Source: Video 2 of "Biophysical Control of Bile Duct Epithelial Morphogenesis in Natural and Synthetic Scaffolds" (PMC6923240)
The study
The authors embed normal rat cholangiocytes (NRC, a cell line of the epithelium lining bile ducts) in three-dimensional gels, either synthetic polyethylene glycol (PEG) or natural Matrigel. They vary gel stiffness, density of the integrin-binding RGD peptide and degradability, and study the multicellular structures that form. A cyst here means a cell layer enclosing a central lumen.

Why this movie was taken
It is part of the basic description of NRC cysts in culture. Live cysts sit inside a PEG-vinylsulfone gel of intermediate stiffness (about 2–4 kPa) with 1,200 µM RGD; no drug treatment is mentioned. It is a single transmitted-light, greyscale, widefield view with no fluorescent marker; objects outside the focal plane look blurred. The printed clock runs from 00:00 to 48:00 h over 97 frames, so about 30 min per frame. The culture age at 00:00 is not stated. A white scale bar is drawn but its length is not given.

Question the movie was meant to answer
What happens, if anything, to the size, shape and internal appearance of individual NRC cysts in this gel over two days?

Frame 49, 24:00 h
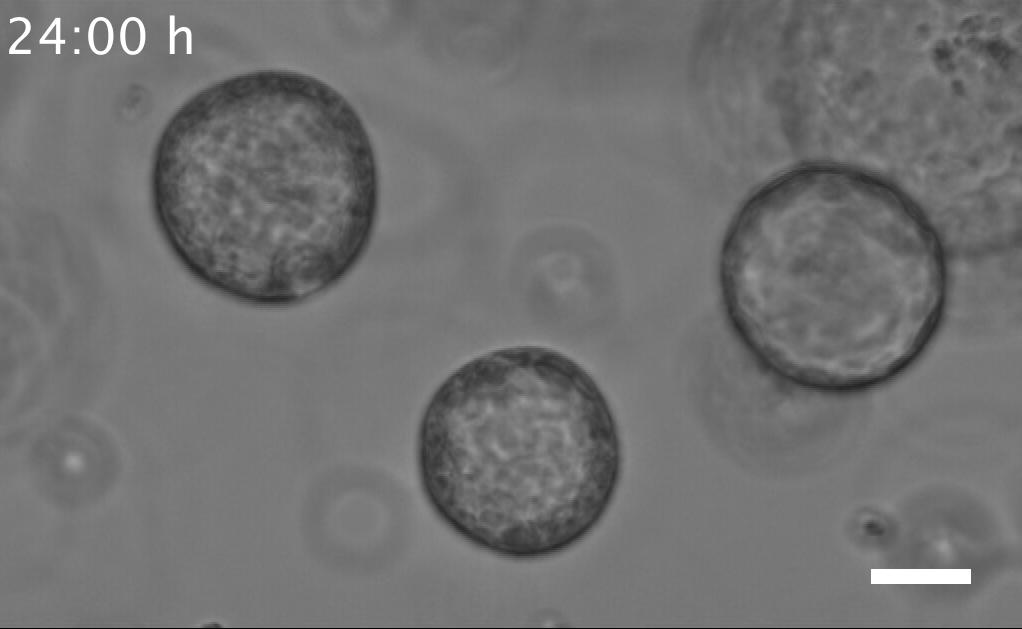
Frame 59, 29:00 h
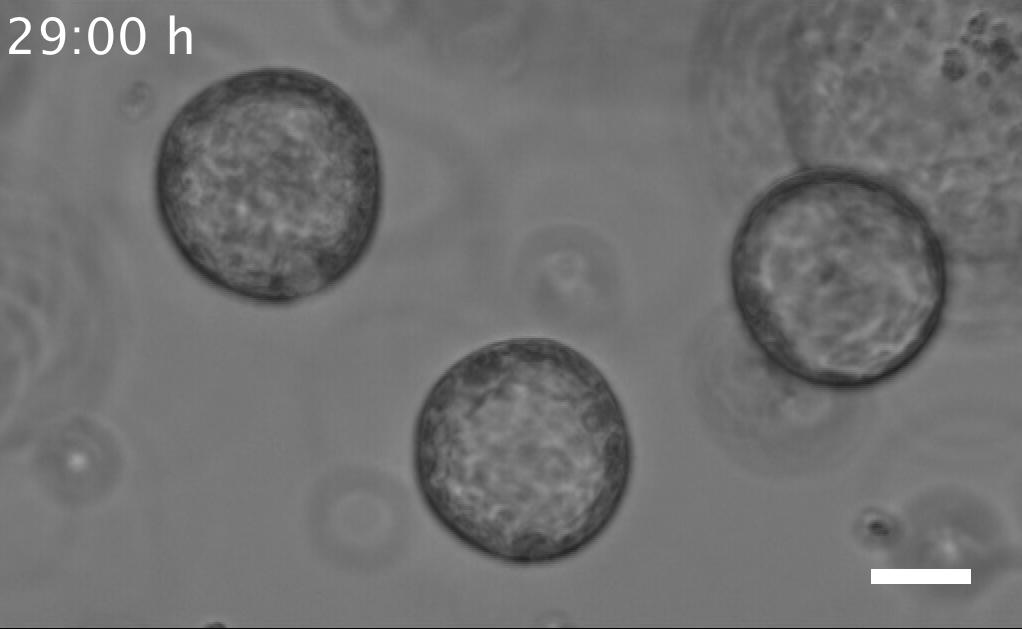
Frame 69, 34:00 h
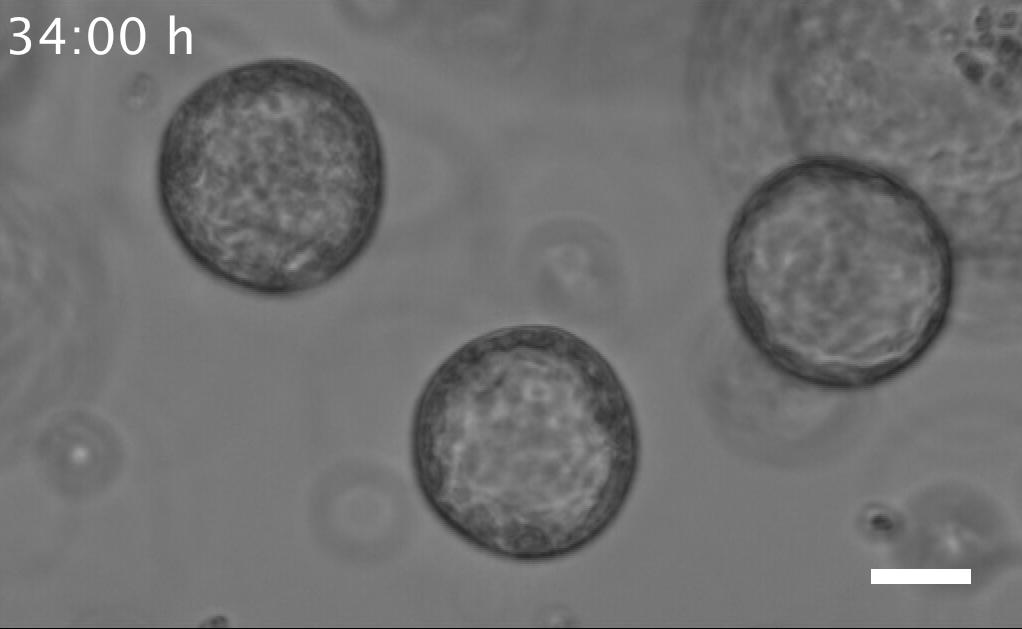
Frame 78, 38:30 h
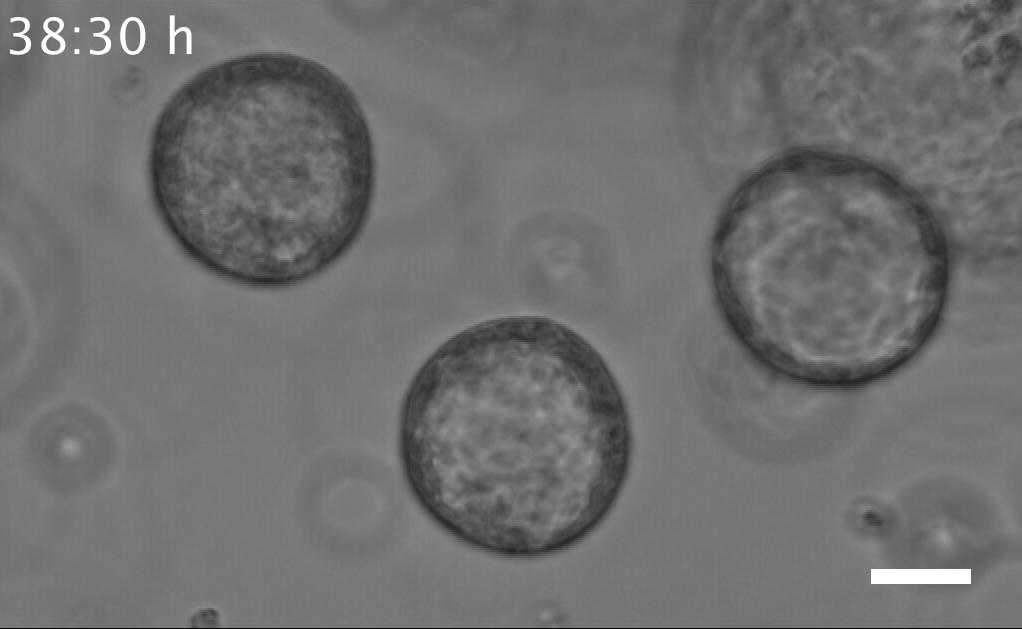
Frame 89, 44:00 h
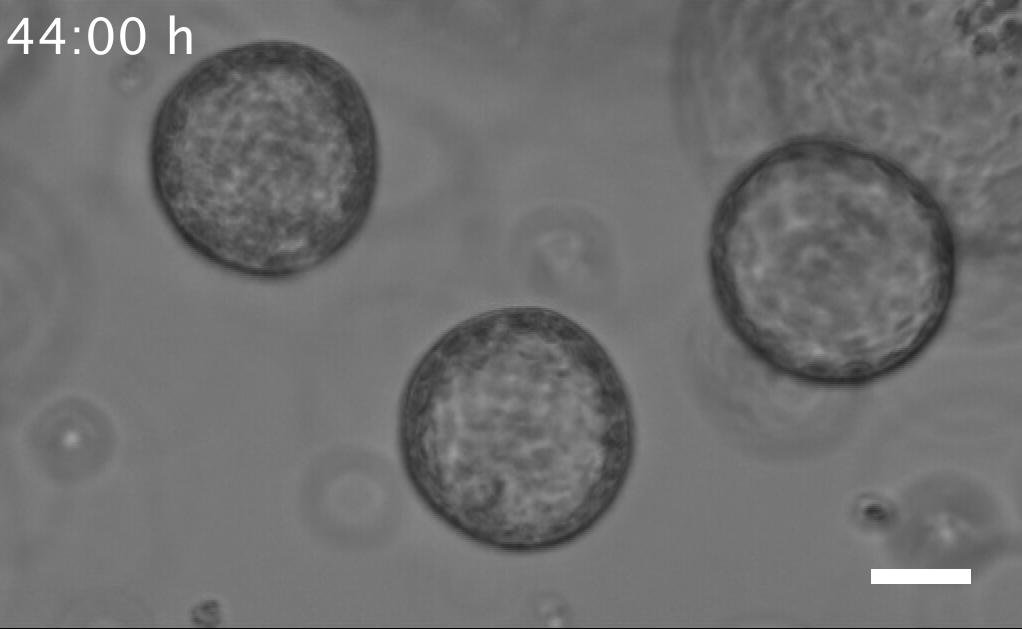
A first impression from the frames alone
Sudden collapse within one frame interval, then refilling over about eleven hours to beyond the former size. Seen: diameter falls by almost 9% between 28:30 and 29:00 (about a quarter of the volume if spherical), after some sixteen hours of steady widening. The outline retracts from all sides and stays closed. It refills in small steps and passes the old peak by about 40:30. A smaller drop (about 2.6%) occurred between 11:30 and 12:00 in the same cyst. Known: cholangiocytes secrete fluid, and other duct-type organoids collapse suddenly by rupture. Inference: luminal pressure opens a small breach that reseals without lasting harm. The background mentions neither leak nor repair. The other two focused cysts do not shrink in the same step, so focus or drift is unlikely.

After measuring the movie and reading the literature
Bile-duct cysts deflate and refill while growing
In one movie, one of three in-focus hollow balls of rat bile-duct cells lost about a quarter of its apparent volume within 30 minutes and swelled past its old size in about eleven hours, a second deflated more deeply but over several hours and also refilled, and the third did neither.

A bile-duct cyst grows by secreting fluid into a closed cavity, so sudden shrinkage means that it lost fluid or changed shape. The test that would separate these, a lumen dye or z-stack, was not done in this experiment. What follows is size in one plane, from three focused cysts in one movie.

The shrinkage is real in 1 of 3 cysts. The cyst touching the giant cyst fell from 236.9 to 215.8 px between 28:30 and 29:00, about 24% of sphere-equivalent volume and 26 robust standard deviations from its usual step. A second edge measure gives about 23%. It passed its former peak at 39:30 to 40:00. A smaller drop at 12:00 in the same cyst is also real. The other two cysts each grew by about 1 px in the same step, the rim stayed sharp, and the outline retracted on every side, so focus and drift are excluded.

A second cyst also deflates, slowly: 36% of its volume from 16:30 to 21:00, with refilling past its old size by 31:00 to 31:30. The third does neither. The events are hours apart, which argues against a shared disturbance.

The best explanation of the fast event is a transient leak that resealed, about 75%. This is inferred. The largest local wall darkening in that cyst's record coincides with the collapse, as crowding of cells around a closing gap might give, but steps two-thirds as large occur without collapse. No gap, jet or debris was seen. Contraction of the cell layer fits the retraction equally well, and lengthening along the optical axis is not excluded. That pressure opened the leak is less certain still. For the slow event, a small leak and reabsorption cannot be told apart.

The source paper uses this movie only for growth kinetics. The text read, a whole-text word search, all four main figures and the supplement's text do not report collapse or refilling; supplementary images could not be viewed. The phenomenon is known: PMC7903752 reports sudden collapse and re-expansion in pancreas duct and cholangiocarcinoma organoids at 30-min frames and models it as rupture and closure. What remains new is small: normal rat cholangiocytes, a kPa synthetic gel, partial collapse, and fast and slow deflation side by side, in one cyst each.

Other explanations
1. Focus, drift or tracing artefact (<2%): two size measures agree, other cysts unchanged.
2. Lengthening along the optical axis with no volume loss (about 8%): not testable in one plane; would need axial lengthening of about a fifth within 30 min, by inference from constant volume.
3. Contraction of the cell layer driving fluid out, with no pressure failure (about 11%): the all-round retraction fits it as well as a leak.
4. Net reabsorption: about 3% for R, too fast; about 40% for M.
5. Discharge into the touching giant cyst, or fusion (about 3%): outlines stay separate; granules in the giant rearrange at frame 59 (correlation 0.42, median 0.90) but also at frames 52 (0.52) and 61 (0.53) without collapse.
6. Medium change or osmotic shock (<2%): events in R and M are 12 h apart and the left cyst shows none.

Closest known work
Nearest, opened: PMC7903752. Mouse pancreas duct organoids and human cholangiocarcinoma organoids, 30-min frames, 'inflates and then suddenly collapses' and expands again; frequent in pancreas, sporadic in cholangiocarcinoma; modelled as rupture, leakage and closure. Same: behaviour and time scale, with a malignant bile-duct relative. Differs, and all that is left as new: normal rat cholangiocyte line, synthetic RGD-PEG gel of kPa stiffness, partial collapse (its example falls to about initial size), and a slow deflation beside a fast one.
PMC12807866 (opened): opening tight junctions collapses pancreatic organoid lumens; induced, not spontaneous.
PMC8664257 (abstract only): Hydra spheroid inflation-deflation.
PMC8419000 (could not be opened): intestinal organoid inflation-collapse, known here only by title in a check.
PMC6056467 and PMC9741396 (word queries only): no match; such queries failed once on another paper, so absence there is not established.

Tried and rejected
Local wall darkening as proof of a breach: first reported from fixed sectors; a sliding-window test over every frame and cyst kept it as the largest in R but found steps two-thirds as large without collapse, so it was downgraded. My earlier remark that nothing similar occurred at 12:00 is narrowed: a step of -8.8 occurs at frame 25, in the sector overlapped by the giant cyst, where it cannot be trusted.
Gel recoil: displacements near R were close to the usual wobble. A first box included the scale bar and gave a false zero.
Jet or debris: none seen, but 30-min frames would probably miss it.
Discharge into the giant cyst: not supported.
Frame 1 to 2 is a focus or position reset and was ignored; a jump of R at frames 9-10 is probably tracing error and was not counted.

